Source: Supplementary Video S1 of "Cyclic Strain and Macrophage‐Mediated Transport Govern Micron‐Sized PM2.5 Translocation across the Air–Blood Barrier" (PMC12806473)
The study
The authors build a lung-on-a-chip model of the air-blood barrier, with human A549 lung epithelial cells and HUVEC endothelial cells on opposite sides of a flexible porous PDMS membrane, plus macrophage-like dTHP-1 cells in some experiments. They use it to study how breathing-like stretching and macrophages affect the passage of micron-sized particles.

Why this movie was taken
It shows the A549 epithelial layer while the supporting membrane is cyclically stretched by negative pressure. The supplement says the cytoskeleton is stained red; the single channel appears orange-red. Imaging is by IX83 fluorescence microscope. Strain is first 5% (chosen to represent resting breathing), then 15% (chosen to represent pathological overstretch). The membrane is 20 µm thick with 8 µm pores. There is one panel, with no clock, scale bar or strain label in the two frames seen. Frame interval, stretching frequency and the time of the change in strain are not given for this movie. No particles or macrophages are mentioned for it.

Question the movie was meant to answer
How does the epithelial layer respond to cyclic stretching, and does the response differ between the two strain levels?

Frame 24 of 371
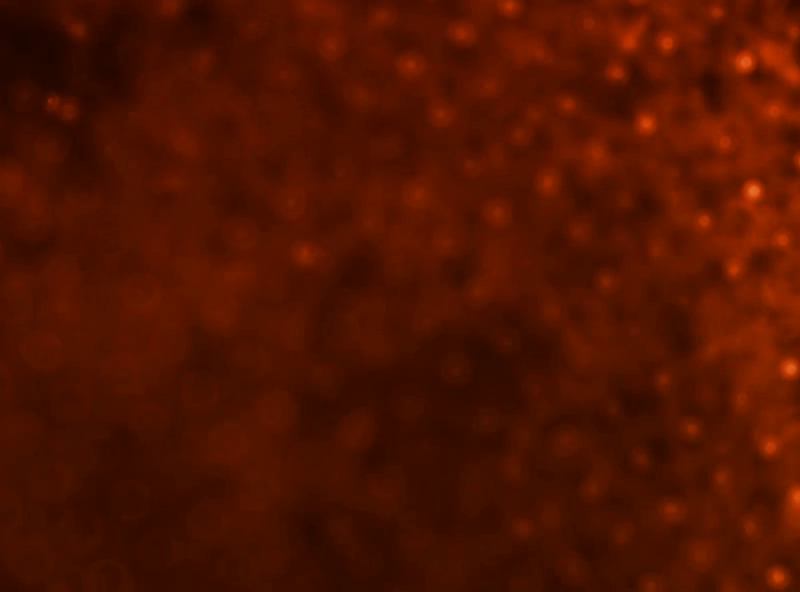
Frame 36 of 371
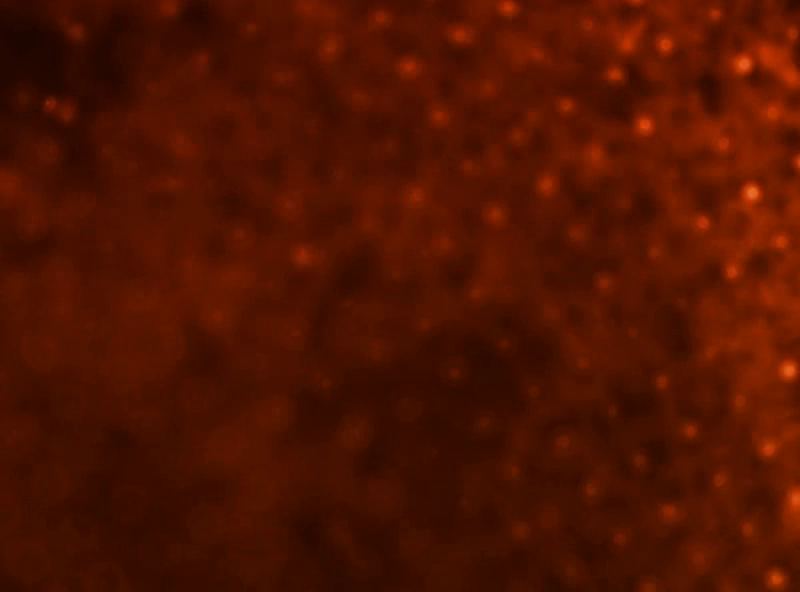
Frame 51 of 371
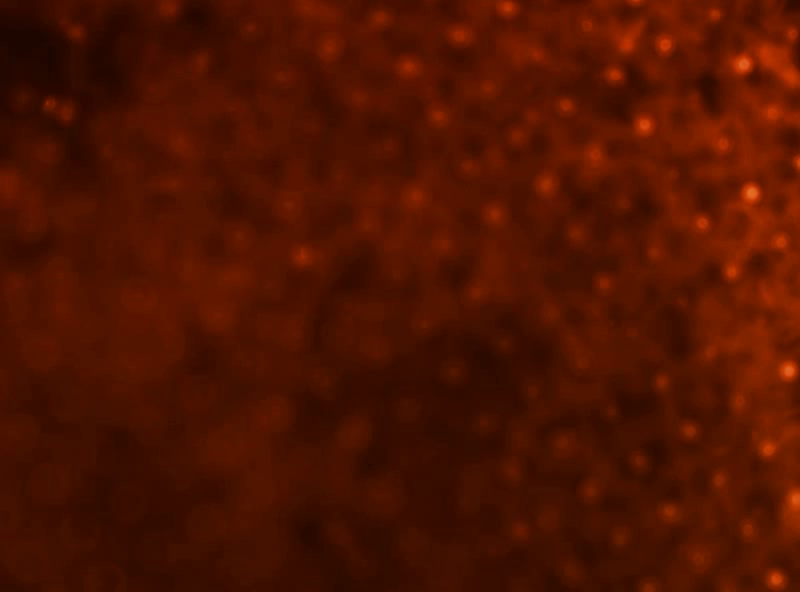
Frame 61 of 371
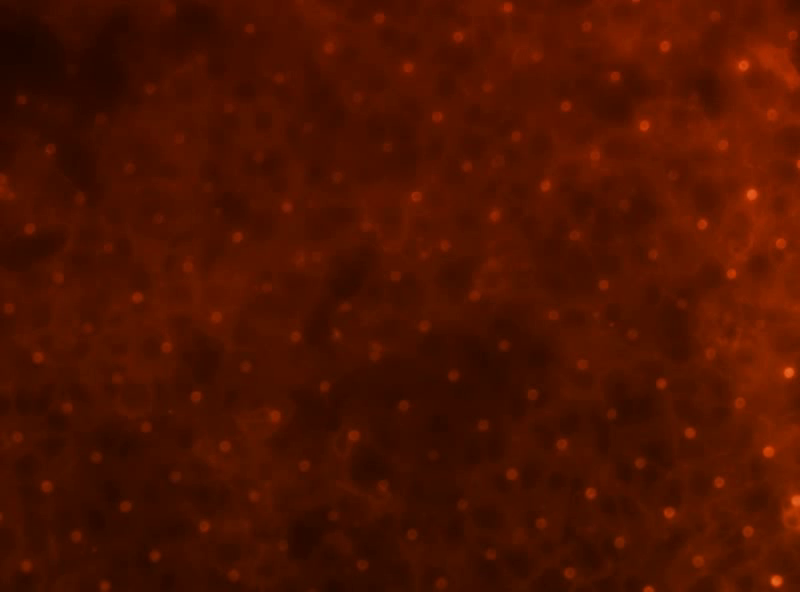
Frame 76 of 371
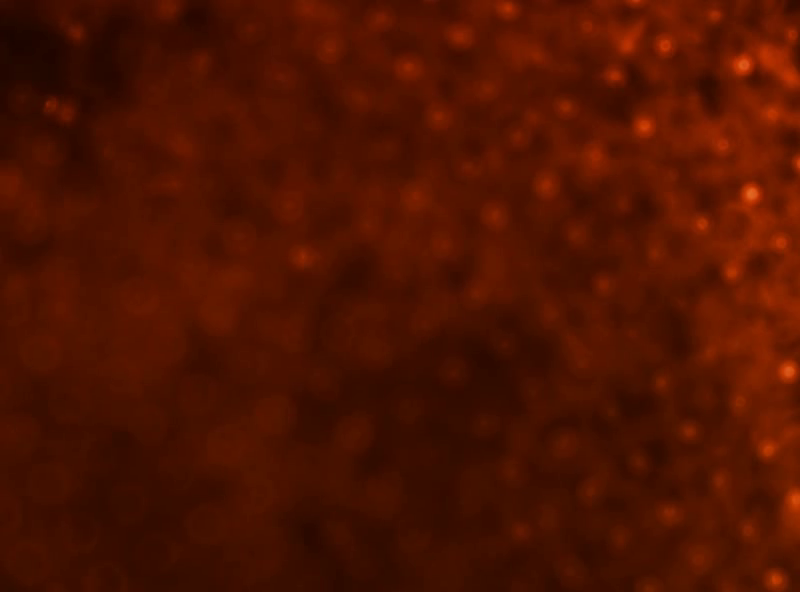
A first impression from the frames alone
The pore lattice shows no measurable in-plane stretch between candidate resting frames and cycling frames. Seen: pores sit on a square lattice that acts as a built-in strain gauge. Matched pores keep the same separation, to within about 1% and along both lattice directions, before cycling (frame 24), in level phases (64, 269, 322), in tilted phases (223, 278) and after cycling (371). What changes in each cycle is focus and slope. Inference: at this site the cells mostly undergo out-of-plane displacement, with far less than the nominal 5% or 15% stretch. A clamp-edge or off-centre field, or a strain value calibrated elsewhere on the chip, could explain this. If it holds across the chip, effects attributed to strain could partly come from bending, fluid displacement or pressure across the pores.

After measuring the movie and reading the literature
Cells labelled 5–15% stretched barely stretch here
In the one lung-chip movie captioned as 5% and then 15% cyclic stretch, the membrane's pore grid shows that the filmed patch moves in and out of focus but widens by less than 1% per cycle, so this movie cannot show how cells respond to those strains.

What could not be tested comes first. There is no z-stack, pressure label or map position, so true three-dimensional strain and the cause stay open. The evidence is one field in one movie.

Cells on an elastic sheet feel stretch only if the sheet lengthens. This movie carries its own ruler, a nearly square grid of bright pores about 58 px apart. I fitted in-plane strain in 369 of 371 frames; none exceeded 1% mean strain. In the 227 frames with at least 60 pores, either axis stayed within 0.6%. The authors' gauge, first-to-fifth pore spacing, agrees over 26,579 measurements.

Could the method miss real stretch? I stretched 15 blurred or extreme frames by 5%, 15%, and 5% on one axis. Recovery was 13, 12 and 10 of 15; every miss returned no fit, never a false zero. A deliberately wrong lattice gave no fit in 15 of 15. Frames 40 and 222 failed all injections, so their near-zero values should not be relied on, and the first deep excursion is the weakest part. Frame 223, cited by the first reader, is unmeasurable.

The claim also needs a correction: stretch is small, not absent. All 13 cycles carry a 0.5-0.9% dilation, which could be strain or an optical effect of defocus.

What changes strongly is focus and tilt. Tilt is unlikely to mask 5%: it shortens one axis only, both read near zero, and the estimated slope is a few degrees where about 18 are needed (inference; objective unknown). Cell patterns in 11 of 11 sharp frames correlate at about 0.97 with frame 64, against 0.70 for a synthetic 2% stretch, so no lasting gap opening is evident there.

The chip itself can stretch. In Fig 2B, pores beneath live cells separate by about 8% at '5%' and 20% at '15%' on both axes (hand-read). This speaks against the broad worry that the paper's strain effects are not strain effects. The mismatch belongs to Video S1, captioned 5% then 15% and 'disruption'. The paper calibrates on blank membranes and gives no strain map. Fig S1 images could not be displayed.

A rim-side field or low delivered pressure are the likeliest causes, undecided; constant pre-strain is not excluded. Strain collapsing towards a rim (PMC8895303) and nominal-versus-actual error (PMC5494114) are known. This is a sound check on one supplementary movie, of modest biological interest. Z-stacks from rim to centre at held pressures would settle it.

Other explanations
1) All frames at one pressure: against, about 13 focus/brightness excursions and a dilation in step with them. Under 3%.
2) Strain hidden by slope or curvature: against, both axes near zero and half-fields agree where measurable; not tested in 3D. About 4%.
3) Tracker biased to zero or locking onto noise: against, 0 of 45 stretched images read as zero and 0 of 15 shifted-lattice fits. Under 2%.
4) Peak strain occurs in unreadable frames: frames 1 and 223 have no fit; 40 and 222 are unvalidated. Frame 37, before the first deep excursion, and 231, 234, 257 in later ones are readable and low. About 5%.
5) Constant pre-strain with a small oscillation: cannot be excluded, no known unstretched frame. About 10%; cyclic strain would still be small.
6) The 0.5-0.9% dilation is magnification change with defocus: not separated, about 35%; true strain would then be lower still.
7) Strain on cell-covered chips is low everywhere: against, Fig 2A,B panels with cells do stretch. About 5%.

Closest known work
Nearest: PMC5494114 (opened): actual membrane strain measured by image correlation differs from set strain in a clamp stretcher, and cites similar differences in Flexcell. Same: nominal is not delivered strain. Differs: clamp slippage, no lung chip or pore gauge.
PMC8895303 (opened): modelled out-of-plane alveolus chip; circumferential strain falls from 17% at centre to 0 at rim, radial strain drops near the clamp. Same: position decides strain. Differs: model of another chip.
PMC13024678 (opened): bead-embedded pneumatic membrane with strain mapping; same kind of gauge, no such mismatch seen in the passages read.
PMC3953117 (abstract only): strain not homogeneous across existing equibiaxial devices.
PMC12806473: source, opened.
Left as new: only that this particular published movie shows under 1% where 5-15% is captioned.

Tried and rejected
Tracker bias and chance locking: rejected, except that frames 40 and 222 could not be validated. Pixel flow with its own control. Hidden peak phase. Three-fold amplitude step (not found). Half-field differences (small where measurable; some halves of blurred frames could not be fitted). Lasting change of cell pattern in sharp frames (none). Absolute scale not recovered (no scale bar, NA or pitch), so slope and travel are estimates.

